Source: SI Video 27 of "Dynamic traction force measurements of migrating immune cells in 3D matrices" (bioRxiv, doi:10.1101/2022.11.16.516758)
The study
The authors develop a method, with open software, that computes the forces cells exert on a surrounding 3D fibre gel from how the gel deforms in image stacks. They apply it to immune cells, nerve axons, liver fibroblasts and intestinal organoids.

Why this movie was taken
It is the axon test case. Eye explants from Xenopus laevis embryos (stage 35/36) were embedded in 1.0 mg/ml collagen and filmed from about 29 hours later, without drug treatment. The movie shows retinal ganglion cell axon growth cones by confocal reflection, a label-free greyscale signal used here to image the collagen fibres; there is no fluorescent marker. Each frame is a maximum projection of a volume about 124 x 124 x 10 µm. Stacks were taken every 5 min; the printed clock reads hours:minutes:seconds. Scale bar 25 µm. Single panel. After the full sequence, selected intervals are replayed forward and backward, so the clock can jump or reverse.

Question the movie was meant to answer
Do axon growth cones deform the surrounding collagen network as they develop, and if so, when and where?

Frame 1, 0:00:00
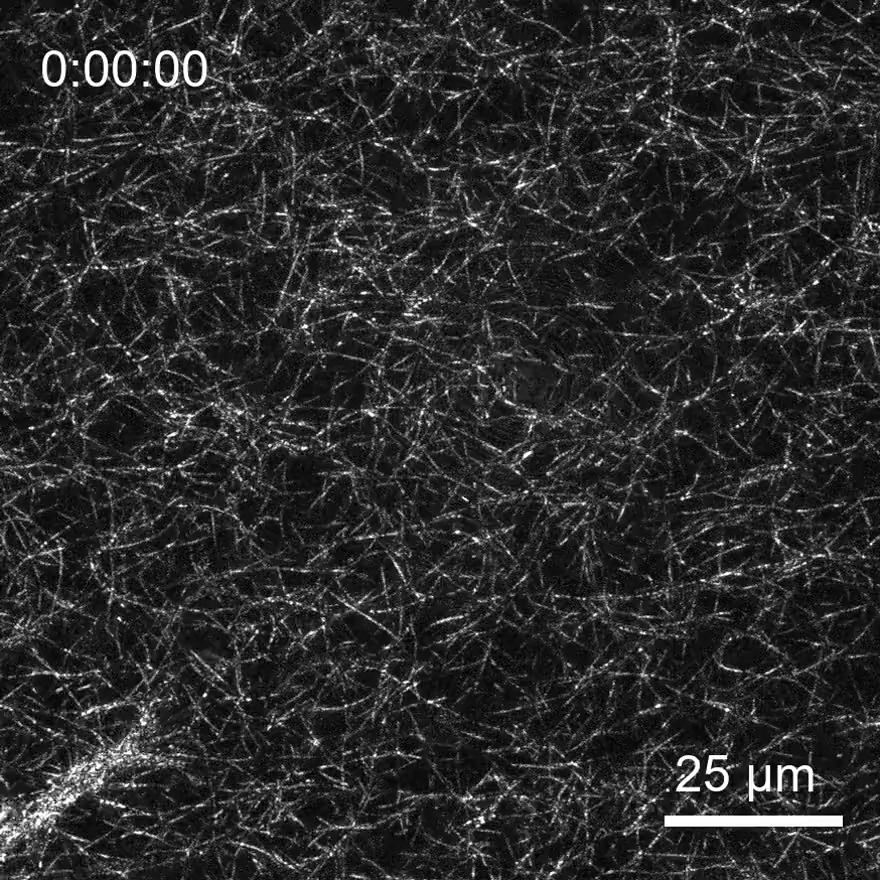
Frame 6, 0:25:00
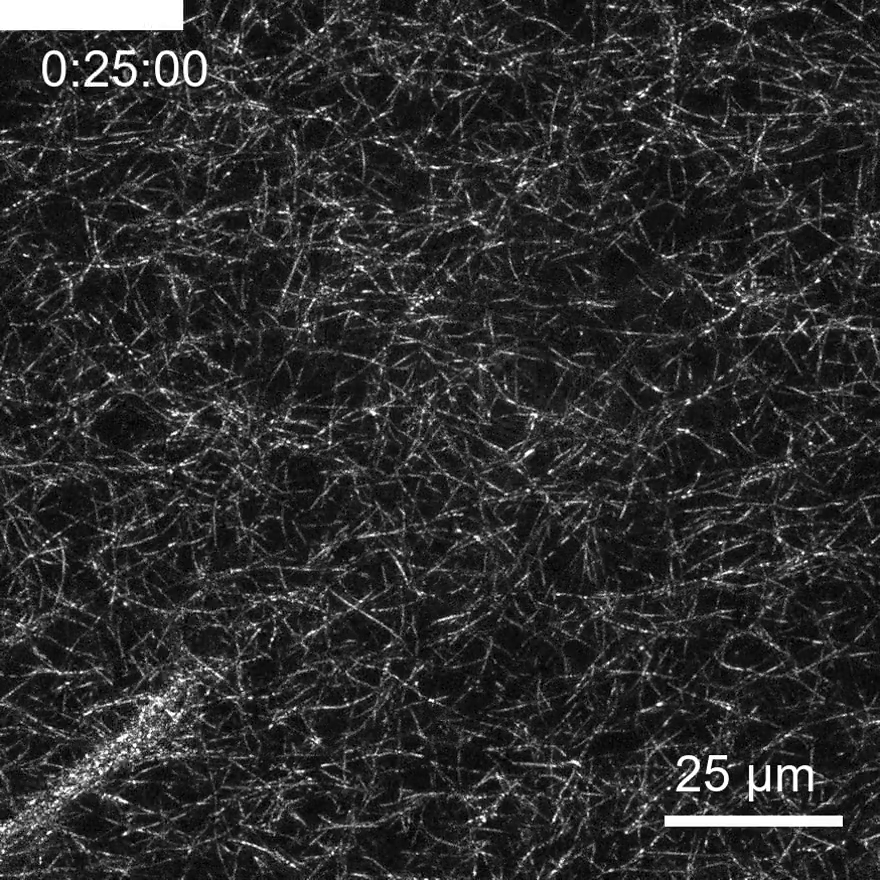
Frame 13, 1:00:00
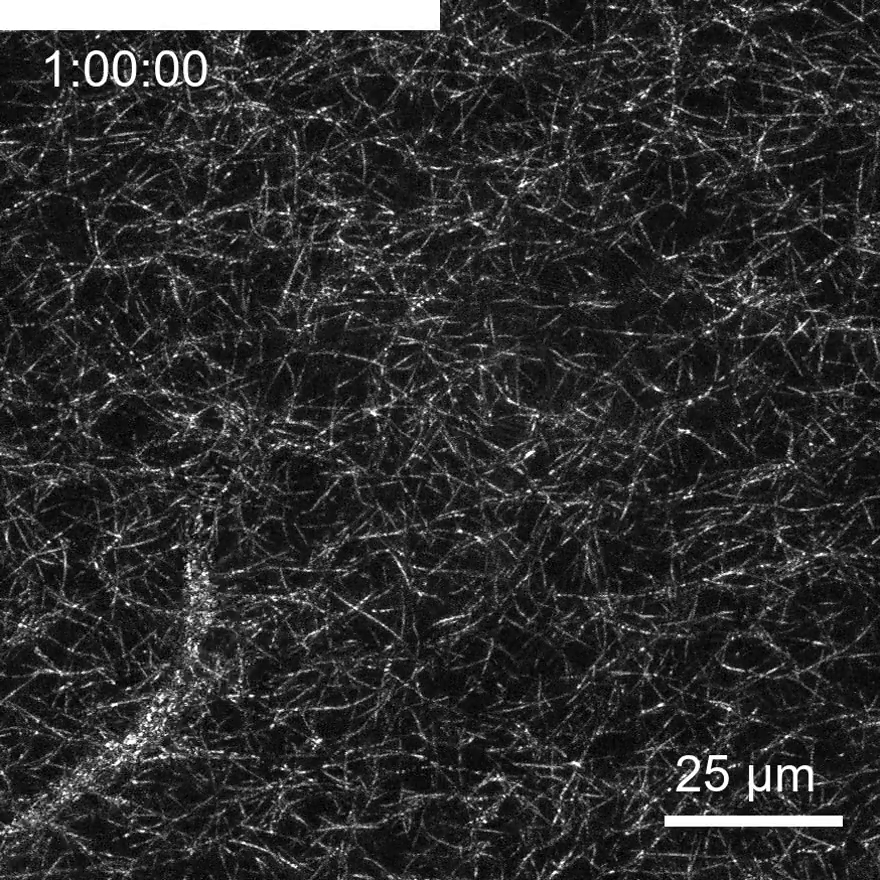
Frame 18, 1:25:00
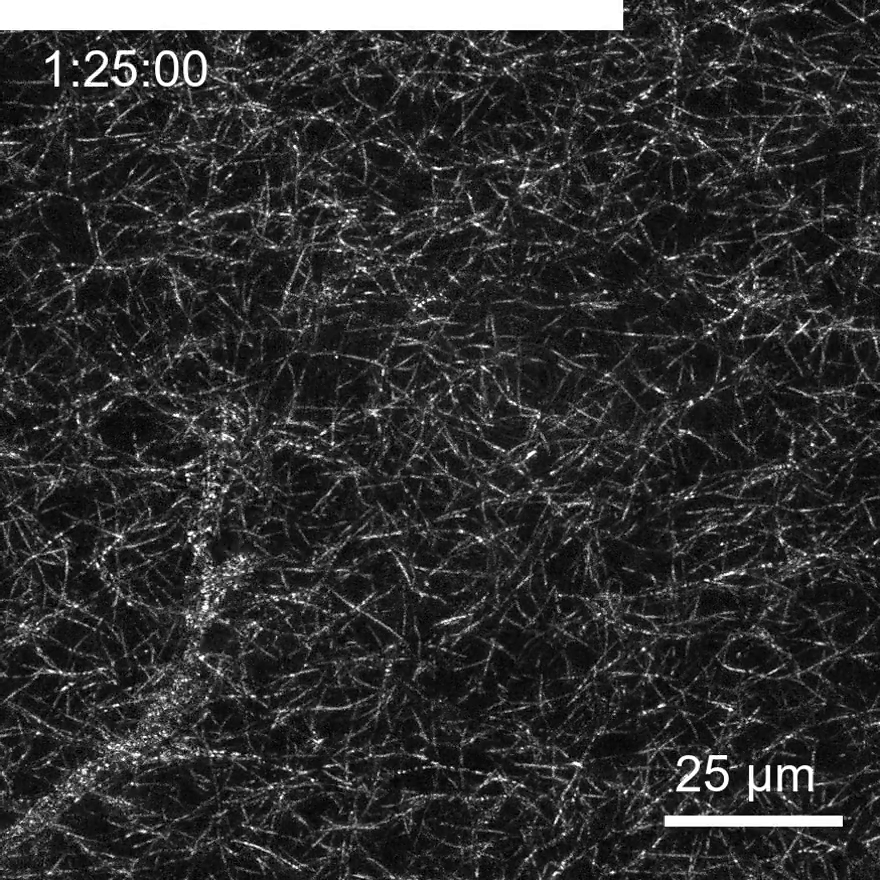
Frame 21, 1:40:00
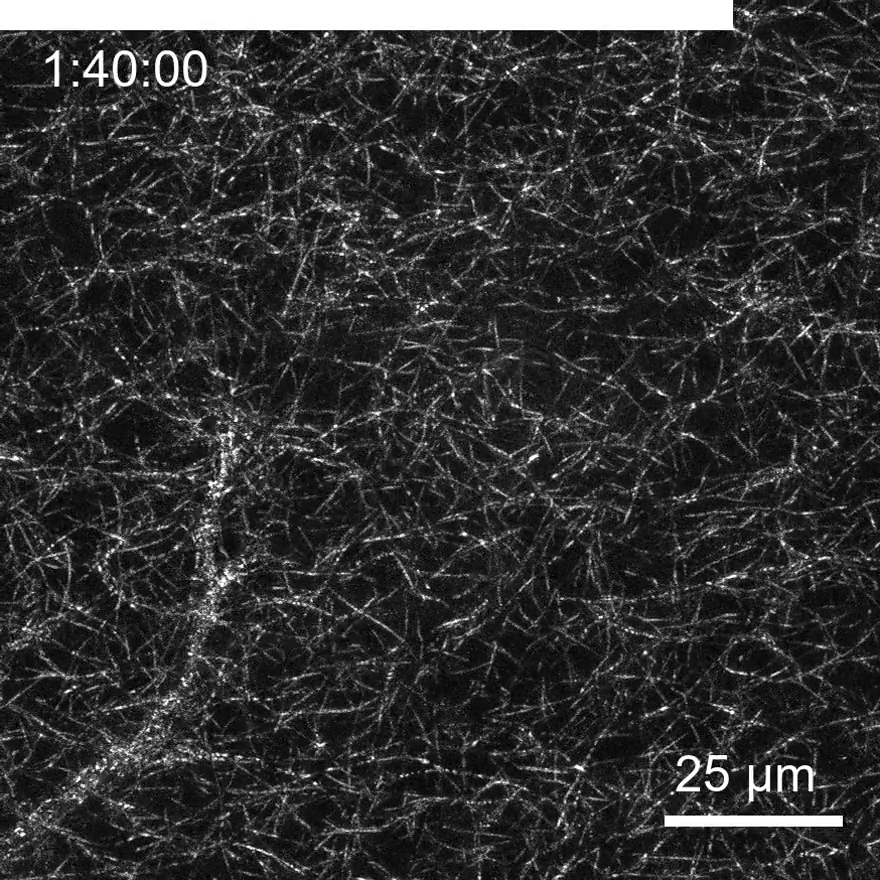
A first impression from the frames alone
The growth cone turns at a pre-existing round fibre-free pore and appears to wrap around it. Seen: a roundish dark area a few micrometres across already lies just ahead of the front at 0:00 and 0:10. The front reaches its edge by 0:25-0:35. At 0:50 granular protrusions lie on several sides of it, and by 1:00-1:15 only the process along one side has become the shaft, with the dark pore against its inner side. The notes describe the turn but say its steering was not visible. Inference: the cone may have probed both sides of a gap (or of a non-reflecting object filling it) and kept the side with better grip or more room, so pore geometry would set the turning point. Chance overlap in a projection about 10 µm deep is a real alternative.

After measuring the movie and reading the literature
Turning axon growth cone straddles a collagen gap
In one frog retinal axon that turned by about 50 degrees, the tip briefly spread around most of an existing gap in the collagen and kept only one side, but such gaps are common, the final axon covers part of this one, and whether the gap caused the turn is untested.

The test that would decide this, single z-planes and many axons, could not be run. What follows is 1 turn of 1 axon.

A frog retinal axon enters from the lower left and turns upward by about 50 degrees. The first reader saw it turn at a round hole in the collagen and wrap around it. The sequence is real, with one correction: the hole is not round beforehand. It is an elongated fibre-free gap of about 28 square µm, and the shaft later fills its western lobe, halving it. The tidy round pore is the remaining eastern part, outlined partly by the axon itself.

Cell-like signal reaches the gap's southern edge at 0:20, its west at 0:30 and its north at 0:40. At 0:50 seven of eight sectors exceed undisturbed gel; the east does not. By 1:10-1:20 the south signal has faded while the west and north persist as the shaft. So the cone straddled the gap and kept one side.

Is straddling more than a broad cone over a porous gel? At 0:45-0:55, 8-17% of random points in the footprint are as widely surrounded. Among points with an equally dark centre it is 5% or less, but those points are clustered and this gap was chosen afterwards.

Depth overlap is weakened because these are maximum projections: a dark patch is dark in every plane shown. Steep fibres or structures outside the slab remain possible. An object in the gap has no support, since its brightness matches other voids.

Steering by the gap is not supported. About 40% of random points lie as close to a comparable gap as the turn does, and the later path favours neither voids nor fibres. With only the largest gaps in the first frame the figure is 29%, and that cut-off is unstable. Streaks west of the gap already point toward the new direction at 0:00, so contact guidance or early filopodia could account for it.

A hint remains. A second fork straddles another large gap; overall 2 of the 3 largest footprint gaps were straddled against 0 of 8 other void centres. The first depends on where its centre is placed, and otherwise the count is 1 of 3. Three of the 8 smaller voids were also left empty, and a third of random spots gained as little signal as the large gaps.

The paper measures intermittent traction and does not report the turn, gap or fork (figures). The nearest opened work shows growth cones crossing space between synthetic fibres. I conclude: one resolved case of ordinary exploration and pruning, with the cause of the turn untested.

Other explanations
1. Gap geometry set the turning point (first reader). For: timing and place coincide; one arm kept; a second gap straddled; a check control. Against: chance proximity about 40%, 1 turn only, west lobe entered. About 0.13.
2. Contact guidance, or early filopodia on the west side, set the heading. For: a streak from about (148,685) to (180,607) is brighter than its western flank from f1 (55-62 against 36-42; eastern flank 41-43 at f1, 49-50 at f2) and meets the node where the cone appears at f9. Against: collagen or cell unresolved; the path as a whole shows no fibre preference. About 0.13, compatible with the main account.
3. A non-reflecting object fills the gap. For: smooth crisp disc at f14-17. Against: brightness matches control voids, the outline is not fixed and the west lobe is entered. About 0.04.
4. Overlap with a gap at another depth. Against: maximum projection of 10 µm, so a dark area is dark in every displayed plane. Open: depths outside the slab and weak reflectors such as steep fibres (my literature search for this, a check, found no test). About 0.02.
5. Splice, drift or compression artefact: rejected.

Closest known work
Nearest: PMC5552865 (opened in passages), hippocampal neurites on electrospun polystyrene meshes with confocal reflection. Same: a growth cone can cross space to a neighbouring, disconnected fibre by filopodium extrusion, which the authors link to steering. Different: coated synthetic mesh, rat neurons; no straddled gap in the passages read. Left as new: one Xenopus retinal axon in native collagen, with both sides of a gap occupied and one side lost.
PMC10993768 (opened in passages): topography sets turning; branching is most frequent when turning decisions are most uncertain. Different: engineered channels, sensory neurons.
PMC3765352 (opened in passages): filopodia climb ridges fast, neurites slowly. Different: 2D ridges.
PMC3549987 (opened in passages): motor axons branch by growth-cone bifurcation in zebrafish. Different: no gap.
PMC12307229 (abstract only): leukocytes use the nucleus to find the path of least resistance among pores. Different: an axon tip has no nucleus.

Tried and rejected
Object by interior brightness: no difference. Exceptional gap size: no, 70th-85th percentile in f1-5 at threshold 60. Turn closer to gaps than random points: no at radius 1.7 and 2.0; at 2.3 the answer is 29% (f1), 86% (f2) and 76% (mean f1-3) because this gap drops out after f1. Path preference: none. Large gaps spared: by late darkness only 0.7-1.3% of random discs are as dark, but pre-existing voids start dark; by added signal 33-34% are as low. Straddling control: above chance only when conditioned on a dark core. Other movies: no axons. Not possible here: z-planes, bright-field, turns across many axons.

